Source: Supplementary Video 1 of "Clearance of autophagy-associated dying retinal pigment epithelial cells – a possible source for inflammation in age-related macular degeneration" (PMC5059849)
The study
The authors stress human RPE cells (ARPE-19 line or primary cells) with serum deprivation and 1 mM H2O2 for 2 h to induce autophagy-associated cell death, then study how human macrophages, dendritic cells or living RPE cells deal with them in culture.

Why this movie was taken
To watch a co-culture live alongside flow cytometry counts. Dying RPE cells are labelled with CFDA-SE (green) and phagocytes with CMTMR (orange-red), over a transmitted-light PlasDIC image, in one merged panel. The methods describe macrophages as the phagocytes and a 2:1 mix; the movie has no detailed caption, so the exact phagocyte and RPE type are unsure. The phagocytes are probably not drug-treated, as triamcinolone is cited for later videos. Methods state one image every 5 min for 24 h at 37 °C, but the file has 143 frames, so the real interval is unsure. No clock is printed; the scale bar value is not legible.

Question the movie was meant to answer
How do the green and orange-red cells behave and interact over time in co-culture?

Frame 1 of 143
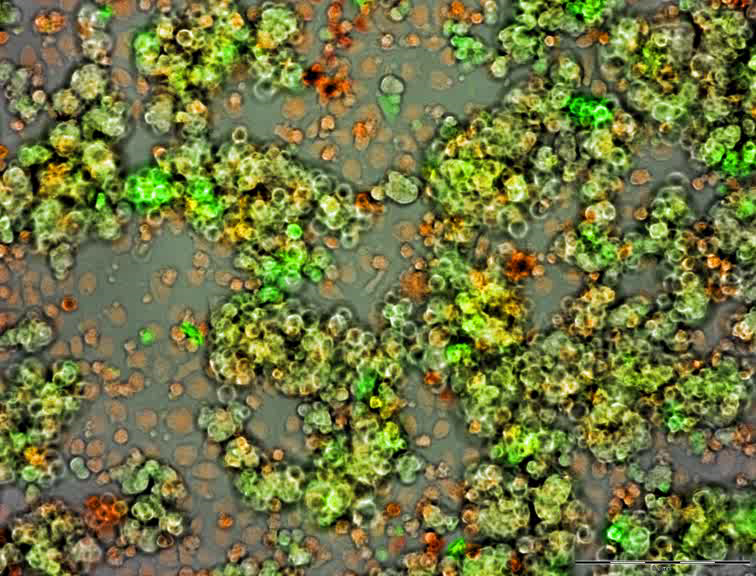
Two cell populations have been put together: RPE cells driven toward autophagy-associated death by starvation and peroxide, labelled with CFDA-SE, and phagocytes, probably human macrophages, labelled with CMTMR. Both dyes bind intracellular proteins, so each should mark its population and travel with any fragment that is eaten. In other systems, dying cells expose phosphatidylserine and release attractants; macrophages find them, bind through receptors such as MerTK, wrap them in membrane and digest them in phagolysosomes. In the retina, failure to clear dead RPE is thought to feed inflammation in macular degeneration. The experiment asks whether and how these phagocytes reach and take up the dying cells.

At the start, the RPE cells are rounded and heaped into multicellular clumps rather than forming a flat epithelium, consistent with detached, stressed cells sticking together. Their CFDA-SE signal varies greatly, perhaps from uneven loading or leakage through failing membranes. The CMTMR phagocytes lie mostly singly on the open substrate between clumps, some rounded and some flatter, with a few bright clusters. CMTMR also appears within and around RPE clumps, so contact has probably begun, but cells stacked in depth can overlap in projection, so mixed signal here does not prove engulfment.

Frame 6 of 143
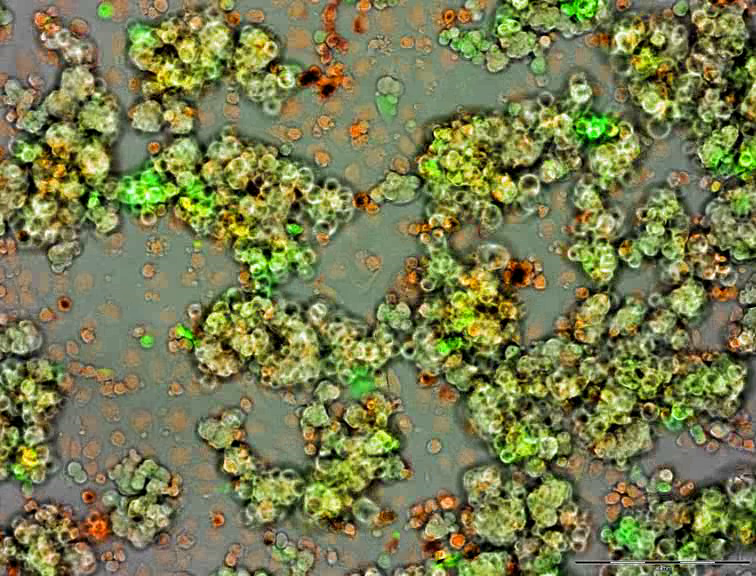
The RPE aggregates are tightening: over these frames the cells draw together, the clump outlines become more compact, and loosely attached cells at the margins are drawn in or left behind, widening the bare substrate between neighbouring clumps. The change is progressive and clumps shift in different directions, which argues against simple stage drift, although settling and a small focus change may contribute. Probably cell-cell adhesion and actomyosin tension do the pulling, which would mean some cells in the clumps are still mechanically active; attached phagocytes could also be pulling.

The CMTMR phagocytes mostly stay scattered on the substrate, but some gather into short rows and small groups, notably in the gap between the two central clumps and along clump edges. This fits local crawling and sticking, though directed attraction to dying cells is not shown. CFDA-SE remains largely within the clumps, and no RPE cell can be followed into a phagocyte, so contact is established but engulfment is not.

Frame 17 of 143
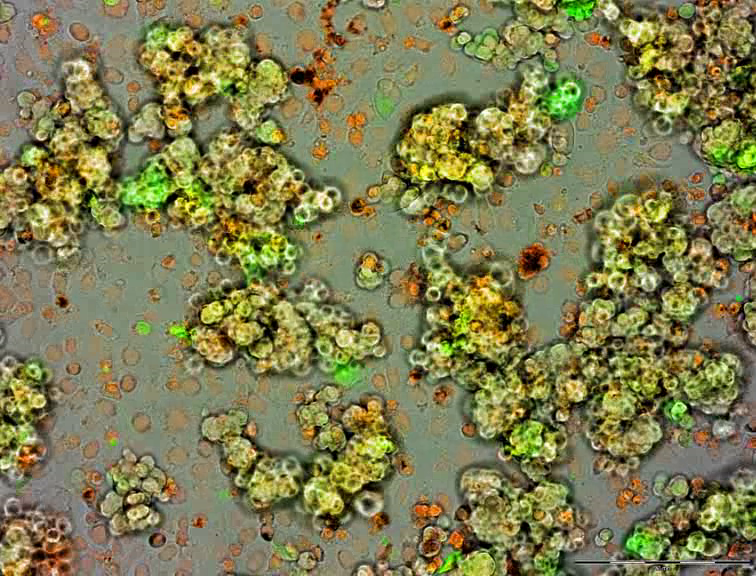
The RPE network is breaking into separate, denser aggregates as tension within each one outcompetes the thin cell bridges between them. The lobe beside the intensely CFDA-SE-labelled cells separates early from the upper central clump, then draws down into the right-hand aggregate, which rounds up; the bridge from the middle clump toward its right-hand neighbour also parts, stranding a small pale group in the gap. Pulling in opposite directions strengthens the case for adhesion and contractility over drift, although it does not show whether surviving RPE cells or embedded phagocytes generate the force.

On the vacated substrate, several cells now look broader and flatter, with thin processes, most clearly by the end. These are probably phagocytes adhering and spreading, though a focus shift toward the substrate may exaggerate this. Beside the isolated lower-left aggregate, a small CFDA-SE fragment appears against a CMTMR cell around mid-interval and stays paired with it. With no stack of cells around it, this is a good candidate for a captured fragment, though binding and internalisation would look alike.

A dense CMTMR cluster separates from the neighbouring clump without being absorbed. Within the compacting clumps the dyes overlap more, but stacking prevents any reading of uptake there.

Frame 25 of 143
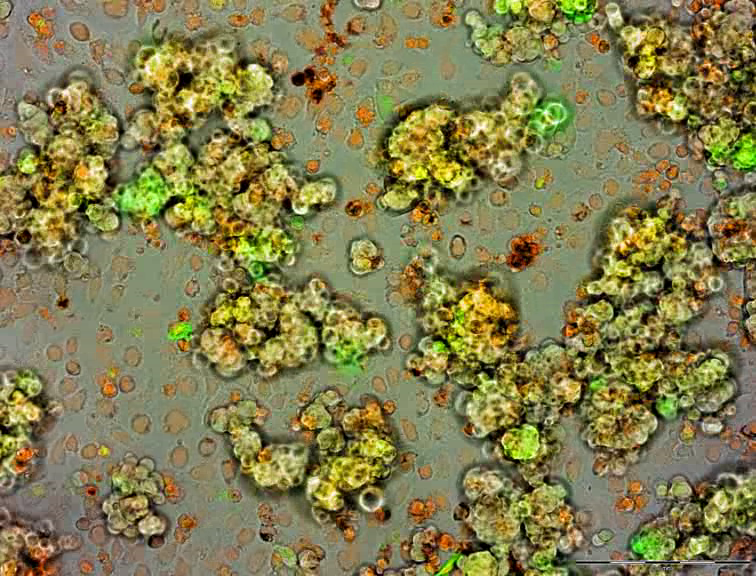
The aggregates are mostly consolidating now rather than breaking apart, as expected once the weaker bridges have gone and the remaining adhesion and tension act within each cluster. The right-hand aggregate withdraws further from the central gap, and a CFDA-SE-bright cell under the middle clump is drawn beneath its edge. One small cluster between them shifts toward its neighbour and then back, so it is probably only weakly anchored.

The intensely CFDA-SE-labelled cells at the tip of the upper central clump become round with a hazy outline. Swelling or dye leakage could do this, but so could lifting out of focus.

Meanwhile CMTMR cells remain grouped along aggregate margins. A small particle carrying both dyes persists on open substrate beside the upper central clump. Left of the middle clump, a CFDA-SE-bright body stays wedged among the CMTMR cells that have flanked it since the start, so this is lasting contact rather than a new encounter. With no stack of cells around them, these are better uptake candidates than the clumps, but binding or overlap would look the same and no engulfment is seen.

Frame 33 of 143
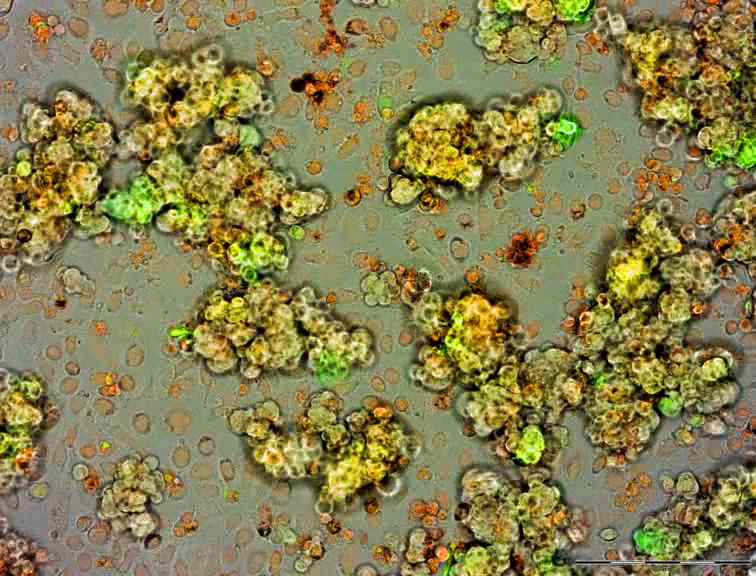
Traction on the substrate and tension within the aggregates are now reshaping the smaller clusters. The little cluster in the central gap moves toward the CMTMR-rich edge of the lower central clump, flattens into a rosette early in the interval, then meets a CMTMR group that bridges it to that clump. It has gained a firmer hold than its earlier back-and-forth suggested; phagocytes may be anchoring or towing it, though its own cells could be spreading. Below the left-hand aggregate, another small group has separated and settled flat.

The upper central clump shortens, and the arm of the clump below the middle one draws inward, so contraction continues. The CFDA-SE-bright cells at the upper clump's tip become compact and sharp again, so their earlier haze was probably focus or height rather than irreversible swelling.

Beside that clump, a weakly CFDA-SE-labelled body gains an adjacent CMTMR-containing spot. This is a new contact or uptake candidate, but no enclosure is visible.

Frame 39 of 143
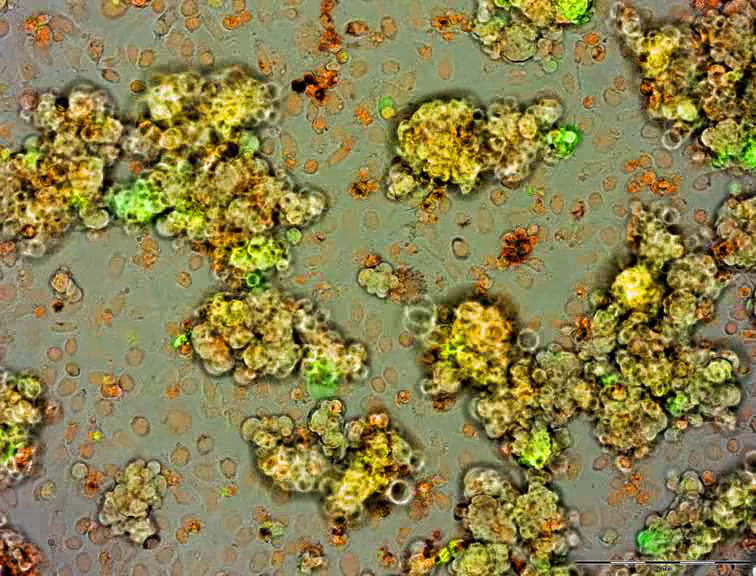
Tension still dominates within the aggregates, and some cells along their edges are now probably losing volume control. Large, clear, thin-walled spheres appear or enlarge beside the lower central clump from about a third of the way through the interval, and another stands out under its lower-left neighbour. They resemble the ballooning blebs that dying cells form when membrane lifts off the cortex and fluid enters, though whole swollen cells or a focus change could look similar. Their lack of strong CFDA-SE or CMTMR signal leaves their origin open.

The upper lobe of the upper-left clump closes its internal gap and meets the left-hand aggregate, while a strongly double-labelled part of the right-hand aggregate rounds into a ball. The CMTMR bridge to the small central rosette has parted, so that hold was less firm than I suggested; the CMTMR cells now fan out beside the rosette. The flat group below the left-hand aggregate shrinks early, beside a CMTMR-rich body. Engulfment remains unseen.

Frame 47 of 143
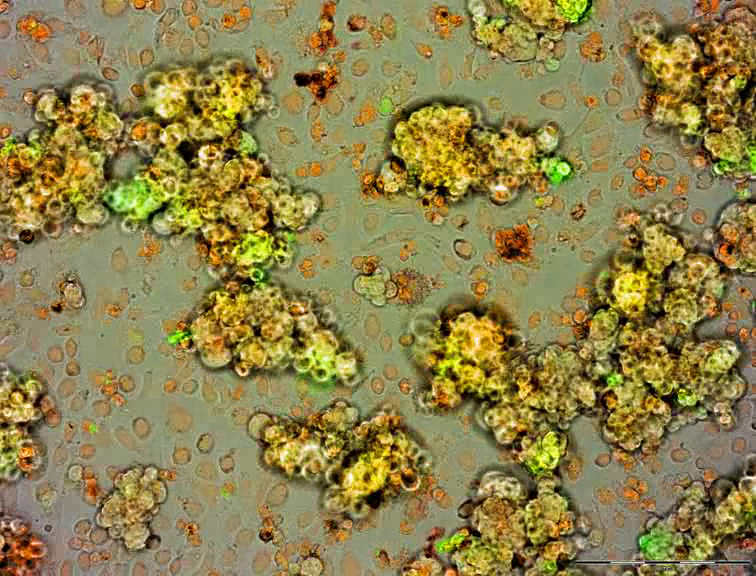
The aggregates are still remodelling as units, most clearly in the clump below the middle one, where the pale group of cells on its upper side sinks into the cleft between two lobes and leaves a more continuous mass. The CFDA-SE-bright cells at the lower tip of the middle clump are also drawn closer to its edge. Adhesion and contraction remain the likely causes, although settling could help the cells drop into the cleft.

The clear spheres beside the lower central clump become faint, while the one under its neighbour stays recognisable throughout. Such blebs can rupture or shrink, but gradual fading also fits movement out of focus, so lysis is not established.

CMTMR cells gather at the lower left edge of the upper central clump, and others stay fanned beside the pale rosette without visibly dismantling it. Above that clump, the CMTMR-containing spot that had sat against the weakly CFDA-SE-labelled body leaves it, and the body is whole and rounded afterward. That contact was therefore transient and removed nothing visible. Below the lower clump, a CFDA-SE-labelled body beside CMTMR cells becomes indistinct late on; uptake, dye loss or displacement could explain this.

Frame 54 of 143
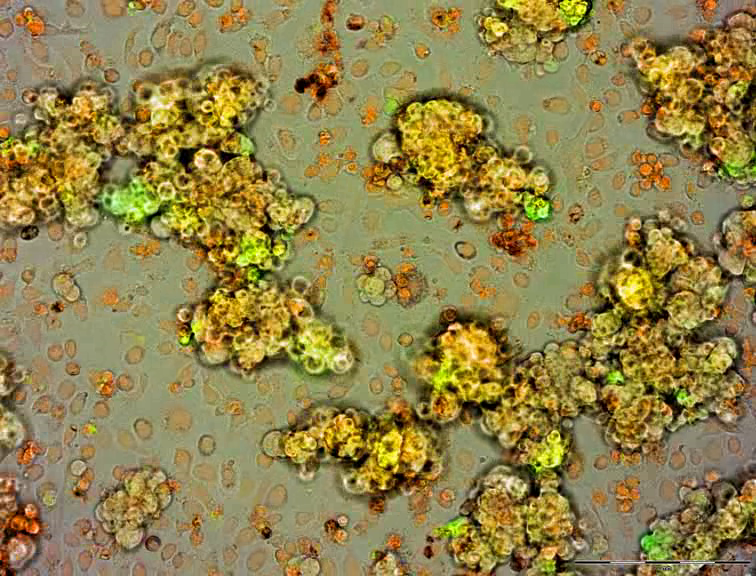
Adhesion and tension are now pulling whole aggregates toward new contacts. The clump below the middle one draws up its lower lobe and shifts toward the lower central clump, mostly early in the interval, as CMTMR cells appear in the narrowing gap. Phagocytes may be providing traction there, or simply occupying the closing space. The arm of the upper central clump swings down, bringing its CFDA-SE-bright tip close to the dense CMTMR cluster. The arm does most of the moving, so this is not evidence that phagocytes are chasing dying cells.

A clear sphere beside the lower central clump is visible again early and then disappears, and another shows briefly on its opposite side. Short-lived blebbing fits, but so do changes in height; the earlier fading was therefore not a final loss.

Left of the middle clump, the CFDA-SE-bright body changes shape against a rounded CMTMR cell: it caps that cell, and around mid-interval the two dyes share one round profile held against the clump's edge. This is intimate contact and could be an uptake attempt, but the CFDA-SE material seems to lie around the phagocyte rather than inside it, so enclosure is not proven. The pale rosette remains intact beside its CMTMR neighbours, so no rapid clearance is evident.

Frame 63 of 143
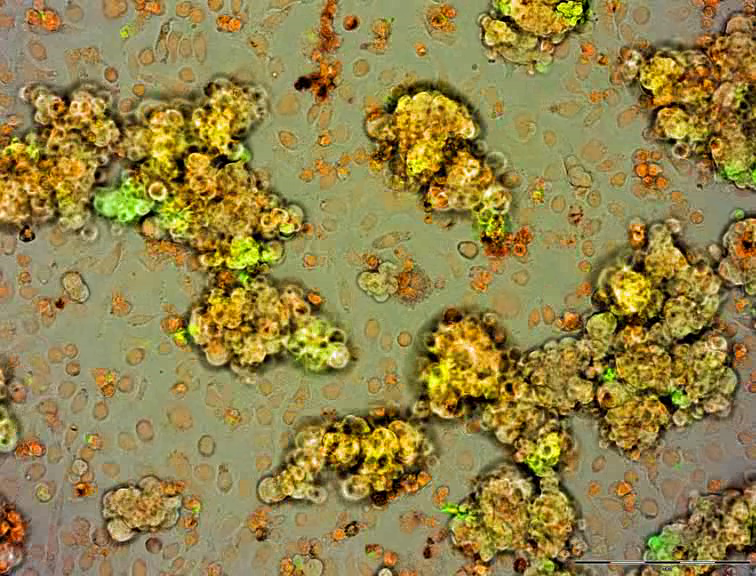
Contact between dying RPE cells and phagocytes is now direct at the upper central clump. Its arm keeps swinging downward, and around mid-interval the CFDA-SE-bright tip meets the dense CMTMR cluster. By the end the tip is no longer a compact bright knot but an elongated, uneven patch interleaved with CMTMR cells, while the cluster looks looser. Phagocytes could be gripping and pulling the tip apart, but clump tension again does most of the moving, and overlap or dye loss could blur the boundary.

The passing arm uncovers the small double-labelled particle that was already lying on this patch of substrate, so it is not a fragment newly shed by the tip. Its CFDA-SE and CMTMR signals stay together, as expected for material held on or in a phagocyte, but enclosure cannot be seen.

The clump below the middle one draws its left arm downward, and CMTMR cells collect along its lower edge. On the open substrate, an elongated cell above the pale rosette becomes clearer, consistent with spreading or crawling. The rosette survives beside its CMTMR neighbours, so prolonged contact alone is not producing rapid clearance.

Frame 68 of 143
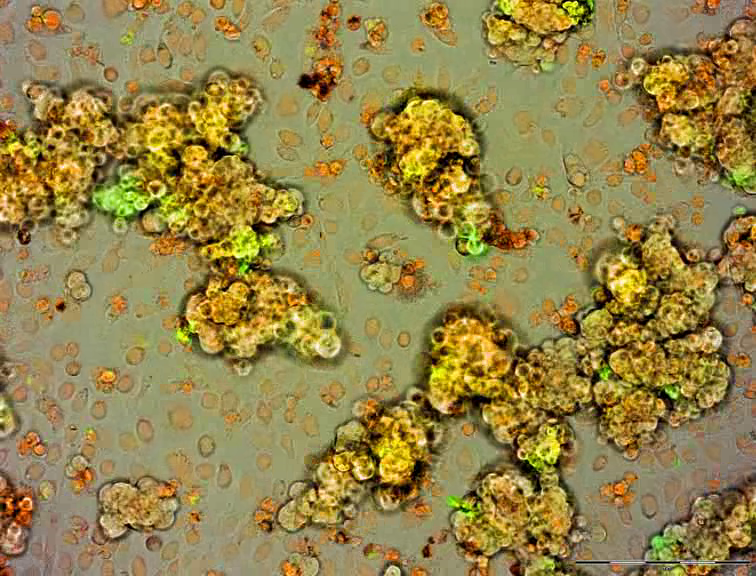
Tension is still moving aggregates as units, and the clump below the middle one now makes its new contact. It pivots, fastest about midway through the interval: its left arm drops, and its other end swings up to the edge of the lower central clump. Pivoting suggests uneven pull, with adhesion at the contact end probably acting like a hinge. CMTMR cells lie along its flanks, but whether they pull is unclear.

At the upper central clump, the CFDA-SE-bright tip is again a compact patch beside the CMTMR cluster, which has drawn together into a dense elongated group. The tip was therefore probably not being pulled apart, as I had suggested; the phagocytes hold contact without visibly enclosing it.

The middle clump's outer lobe steadily loses CFDA-SE signal while nearby labelled cells stay bright. Dye leaking through failing membranes would fit, but focus or cell rearrangement could contribute, and no signal visibly passes into phagocytes. The pale rosette persists beside its CMTMR neighbours.

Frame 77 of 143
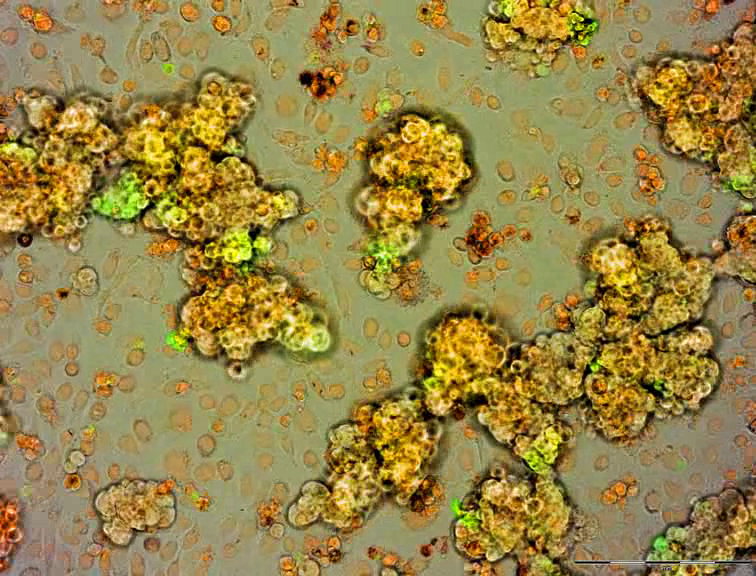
The aggregate's own tension and adhesion now override its contact with phagocytes. The CFDA-SE-bright tip of the upper central clump stays beside the dense CMTMR cluster at first, looking hazy and probably lifted off the substrate. It then breaks away in a fast swing before mid-interval and lands against the pale rosette, where it stays. The sudden release followed by a stable hold fits a weak attachment giving way and RPE-to-RPE adhesion, or the rosette's CMTMR neighbours, catching the tip.

The CMTMR cluster stays behind as a loose, branched group with no obvious CFDA-SE signal, so prolonged contact produced neither firm capture nor visible uptake. As the clump's upper end pulls down, the weakly CFDA-SE-labelled body seen there earlier comes back into view beside CMTMR cells. It lies almost where it did before the clump covered it, so it was uncovered rather than shed.

The clump below the middle one shortens its lower arm. The middle clump's outer lobe regains some CFDA-SE signal, so its earlier fading was probably at least partly focus or rearrangement, not only leakage.

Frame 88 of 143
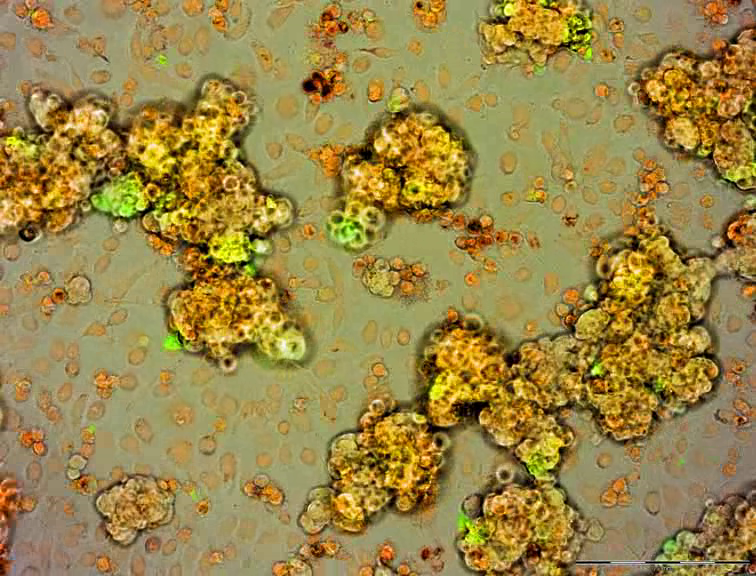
Internal tension in the upper central clump wins again, this time over its new contact with the pale rosette. The CFDA-SE-bright tip peels off the rosette early in the interval, then swings sideways and is drawn up toward the main mass, ending as a knot of distinct round cells. I called that hold stable in my last note, but it was brief. The rosette stays behind intact, so neither its cells nor its CMTMR neighbours gripped firmly. The faint CFDA-SE body at the clump's top shifts with the edge, suggesting it is attached and the whole clump is pivoting.

The pivot carries the clump's flank against a CMTMR group, while the formerly compact CMTMR cluster on its other side spreads into a row reaching the lower edge. Phagocyte crawling probably contributes there, though chemotaxis is unproven. The right-hand aggregate also closes its internal clefts.

CFDA-SE remains concentrated in the tip cells, with no visible transfer into phagocytes: contacts keep changing, but clearance is not evident.

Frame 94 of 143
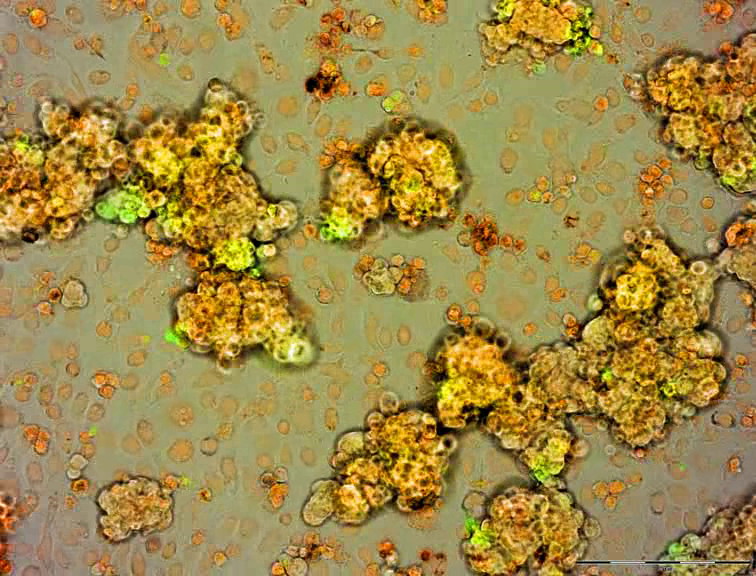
Contraction is now acting lobe by lobe within the upper central clump. The CFDA-SE-bright tip is drawn up against the left lobe and becomes a compact patch, while the main mass rounds up and a deep cleft sharpens between the two. Cells within each lobe probably cohere more strongly than the lobes hold each other, although rotation of the clump could also expose the cleft.

As the clump's upper edge retracts, the faint CFDA-SE body stays almost in place and ends up separated from it, so it was less firmly attached than I suggested. It now lies flush against a CMTMR-containing body, and by the end the two appear to share one flattened outline. Overlapping cells could look the same, but away from the stacked clumps this is a strong uptake candidate.

The CMTMR row beneath the clump gathers early into a dense knot with a few trailing cells and loses most of its link to the clump edge. Adhesion between phagocytes, or to debris among them, probably outweighs their hold on the RPE cells. The knot has no obvious CFDA-SE signal, and the pale rosette remains intact beside its CMTMR neighbours, so large-scale clearance is still not evident.

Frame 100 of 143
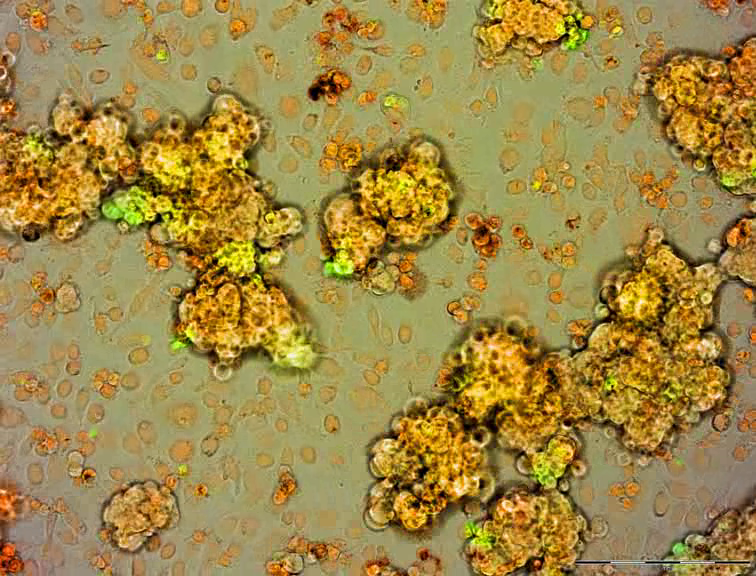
Several RPE aggregates are now being pulled into one linked mass, probably by cell-cell adhesion and contraction. The clump below the middle one first draws in its left arm and rounds up; then, mostly in the last third of the interval, it follows the lower central clump as both shift toward the right-hand aggregate, which hardly moves. Their contact holds while the bridge to that aggregate shortens and thickens. This suggests that tension now passes between clumps, unlike the earlier phase when weak bridges broke. The CFDA-SE-bright knot beneath the bridge barely follows and looks more pinched off, so it is probably held by the aggregate below.

In the same late step, the unconnected upper central clump swings down and its CFDA-SE-bright tip touches the pale rosette again. That shared timing leaves room for a disturbance of the medium acting on loosely attached clumps. The CMTMR group on its flank stays behind, arguing against phagocytes towing the clump, and the nearby CMTMR knot loosens into rounded cells.

Above the clump, one rounded outline now encloses a bright CFDA-SE lump, weaker CFDA-SE and a CMTMR spot. This looks like one cell holding another's material, although the eater's identity and its difference from overlap remain unclear.

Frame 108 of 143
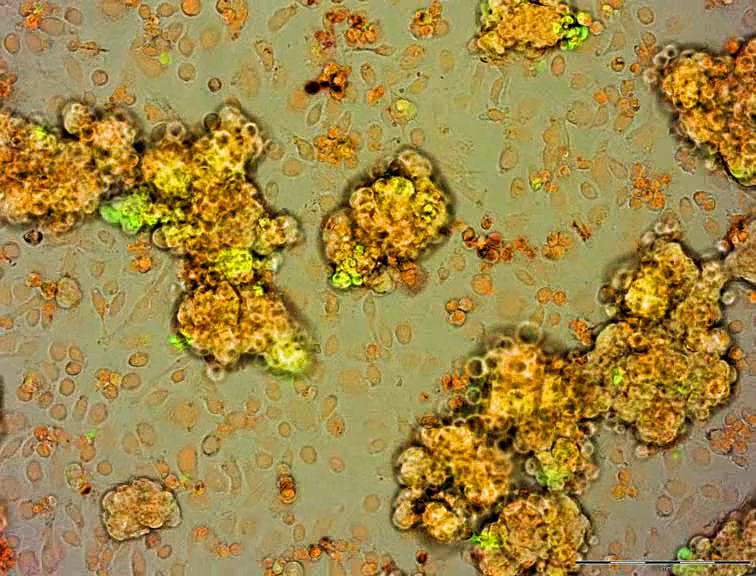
RPE-to-RPE adhesion is now absorbing small groups as well as linking large aggregates. By about mid-interval, the upper central clump has drawn its CFDA-SE-bright tip inward and closed much of the cleft between its lobes. The pale rosette disappears as a separate group under the clump's lower edge, while CMTMR cells remain there. The rosette was probably incorporated or covered, so its disappearance is not evidence of phagocytic clearance.

The two lower clumps continue toward the right-hand aggregate, and the lower one now presses against the aggregate below. The CFDA-SE-bright knot lies closer to the linked mass, so its pinching off was temporary. CMTMR cells become exposed at the retreating edge and stay on the substrate, again arguing against towing. Clear spheres stand out along this edge from mid-interval; blebbing is plausible, but the clump is also hazier, so height may contribute.

The nearby CMTMR knot spreads into a row, probably by crawling. The isolated cell above the clump keeps CFDA-SE and CMTMR within one outline, so its double label is not a passing overlap; no engulfment is resolved in the clumps.

